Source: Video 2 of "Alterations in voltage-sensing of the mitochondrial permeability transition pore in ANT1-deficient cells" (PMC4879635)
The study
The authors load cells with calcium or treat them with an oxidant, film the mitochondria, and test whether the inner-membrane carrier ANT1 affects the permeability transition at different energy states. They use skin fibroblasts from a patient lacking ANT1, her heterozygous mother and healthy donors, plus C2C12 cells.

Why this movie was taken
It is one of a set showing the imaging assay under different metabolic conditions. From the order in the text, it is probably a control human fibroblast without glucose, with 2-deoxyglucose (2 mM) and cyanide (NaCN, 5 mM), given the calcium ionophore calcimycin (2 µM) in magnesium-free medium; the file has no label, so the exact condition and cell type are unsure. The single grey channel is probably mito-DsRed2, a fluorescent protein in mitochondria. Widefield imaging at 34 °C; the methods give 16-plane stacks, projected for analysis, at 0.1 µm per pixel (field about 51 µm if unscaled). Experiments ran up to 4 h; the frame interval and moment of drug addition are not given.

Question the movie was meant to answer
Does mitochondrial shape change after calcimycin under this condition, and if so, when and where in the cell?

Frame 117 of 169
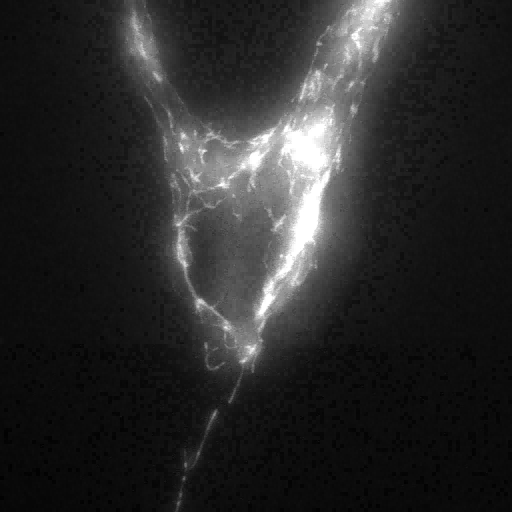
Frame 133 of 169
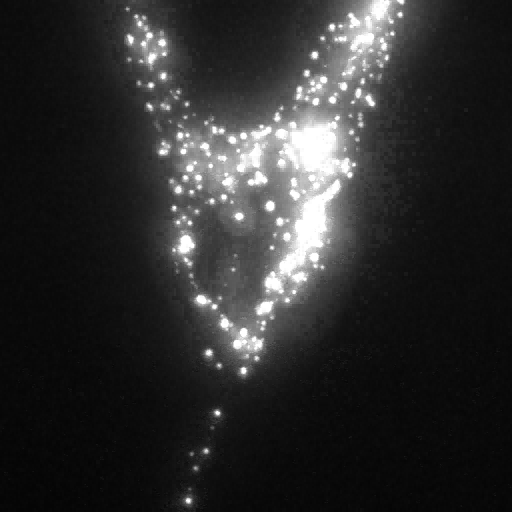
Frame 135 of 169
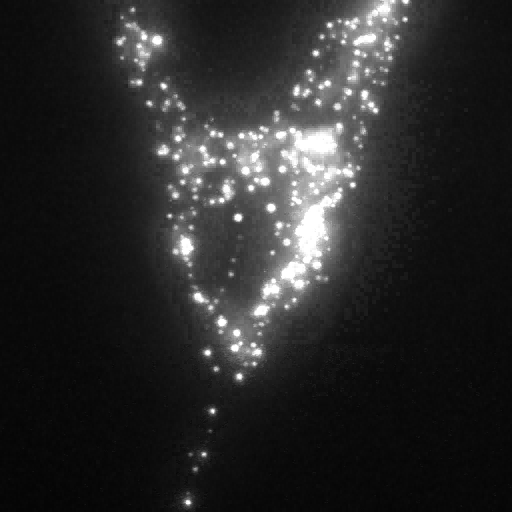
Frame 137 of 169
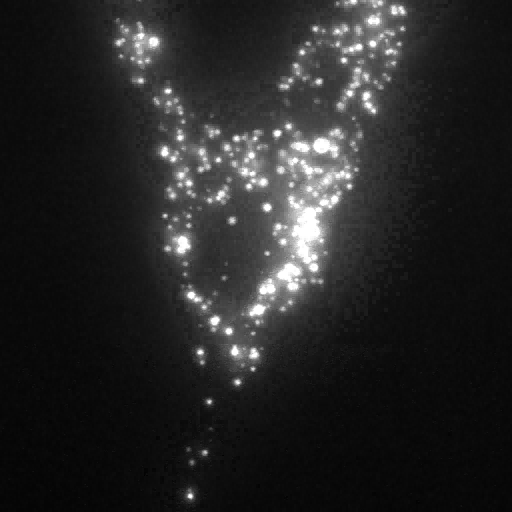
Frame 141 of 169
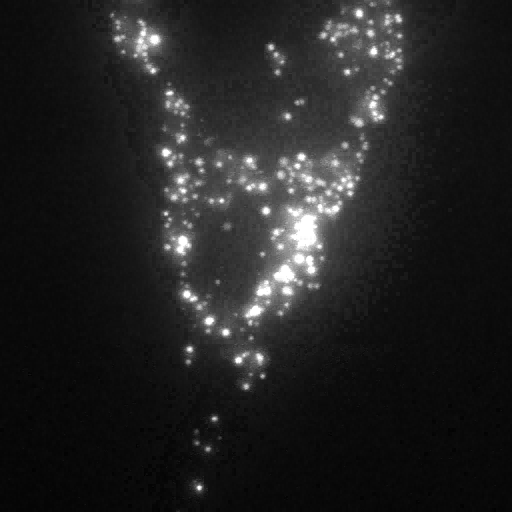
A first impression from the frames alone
Tubules become spheres almost cell-wide within about three frames after a long lag. Seen: at frame 130 the network is still largely tubular; at 133 nearly every resolvable mitochondrion outside the dense mass is a separate sphere. Mitochondria with no visible connection change almost together. Inference: a cell-wide signal crosses a threshold, such as cytosolic calcium, ATP exhaustion or loss of cytoskeletal support, or the drug was added just before. A wave from mitochondrion to mitochondrion is possible but not resolved at this sampling.

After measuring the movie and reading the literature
Calcium-stressed mitochondria ball up together after long delay
After a long quiet period, 103 of 116 round mitochondria scored in one stressed cell took their ball shape within three movie frames, which is the event the source paper filmed and measured, although a few had begun earlier.

The cause cannot be tested in this file: it has one mitochondrial channel, no drug mark, no frame interval and no label. What can be tested is the shape change, and it is real.

For about 130 frames the mitochondria stay thread-like, moving in the first thirty frames and then nearly still. Then they ball up. The network is tubular at frame 130, mixed at 131 and almost all balls at 133. Of 116 round bodies scored at 133, 103 first appear round in frames 131 to 133. Whole-field roundness rises from 10 to 90 percent in 2.5 frames. There is no cut or focus jump.

Three results go against a perfectly common switch. Thirteen of the 116 bodies are round earlier, and the thin tail mitochondrion beads from about frame 116. The dense mass resolves later, perhaps only because it is saturated. And weak spatial gradients are significant: tiles say the top changes earlier, while traced objects say the left and, through the tail, the bottom. Because the two disagree, I do not claim a direction. A synthetic sweep showed that the test under-reads slopes, so a sweep of one or two frames is not excluded. The first reader's caution about a wave was right.

A late step also appears in four of the five other movies opened, one cell each: clear in three, weaker in s6; calcein cannot be scored. One of these, s6, is the C2C12 cell of Figure 6B, so file order does not follow the legends and the condition of the present movie is less certain than assumed. There is no undrugged control.

The source paper reports the event. Onset is defined as a sudden fall in a thinness ratio; Figure 1D shows threads becoming balls, Figure 1E a lag then a cliff, and Figure 6C the same in C2C12 cells. My imitation of that ratio did not show the step in this compressed file.

The reader's inferred cell-wide signal is plausible, at about 55 percent, but narrowly spread independent thresholds or a fast sweep fit nearly as well. Figure 3 shows matrix calcium still creeping up late in its X-Rhod-1 trace, so calcium, energy failure and other triggers all remain open. The nearest outside paper I opened sees ionophore-induced swelling in discrete groups of mitochondria. Left as new are the per-mitochondrion count and early tail beading, in one cell. It is a real, already reported event, and I score it low.

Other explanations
Drug added just before 130 (about 7%): Fig 1E has calcimycin near 10 min and swelling near 170; motion falls in frames 1-33, not near 130; no addition mark here, and Fig 1F controls average only about 60 min with cyanide.
Fast sweep or wave (about 20%, raised): weak gradients are significant, but tiles and objects disagree in direction, and a 1-2 frame sweep is not excluded. Video 3 objects also show a gradient (rho -0.41, -0.43), s8 none.
Independent thresholds, narrowly spread (about 25%): 13 of 116 early bodies, late dense mass; not separable from a common clock.
Rounding without pore opening, by fission, cytoskeletal loss or other ion-driven swelling (about 15%): untested. Cell retraction comes after rounding, at 135-140.
Focus, splice or codec (under 2%). Cause and timing rivals overlap, so they do not sum to one.

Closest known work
Nearest outside the source: PMC13192729 (opened, passages): live HAP1 cells, ferutinin, PTP swelling in discrete groups of mitochondria. Same within-cell timing question; differs in ionophore, cell type, label-free readout and onset within seconds.
PMC4879635 (source, opened): same movies and event, scored per cell.
PMC11701880 (opened, passages): stepwise ferutinin in neurons, astrocytes, fibroblasts; potential lost mitochondrion by mitochondrion, not shape.
PMC9647522 and PMC4755738: search openings only, not opened.
Left as new: only the per-mitochondrion count and the early tail beading, in one cell. The thinness-ratio method paper (ref 44) was not found.

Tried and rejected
Thinness-ratio imitation failed. First tile fit gave a late peak at 135-138, probably partly cell retraction moving bodies between tiles. My earlier 'no wave' claim is narrowed after the synthetic sweep. My earlier labels of s6 as peroxide and s8 as C2C12 are withdrawn. Frame interval from matching video 1 to Fig 1E (about 1.5 min) is only suggestive, and not applied here. Local clustering of onset in video 1 (Moran 0.111 v null 0.027) was found but uses overlapping tiles. Searches 26-28, 32-35, 38 and 39 gave no nearer fibroblast case.

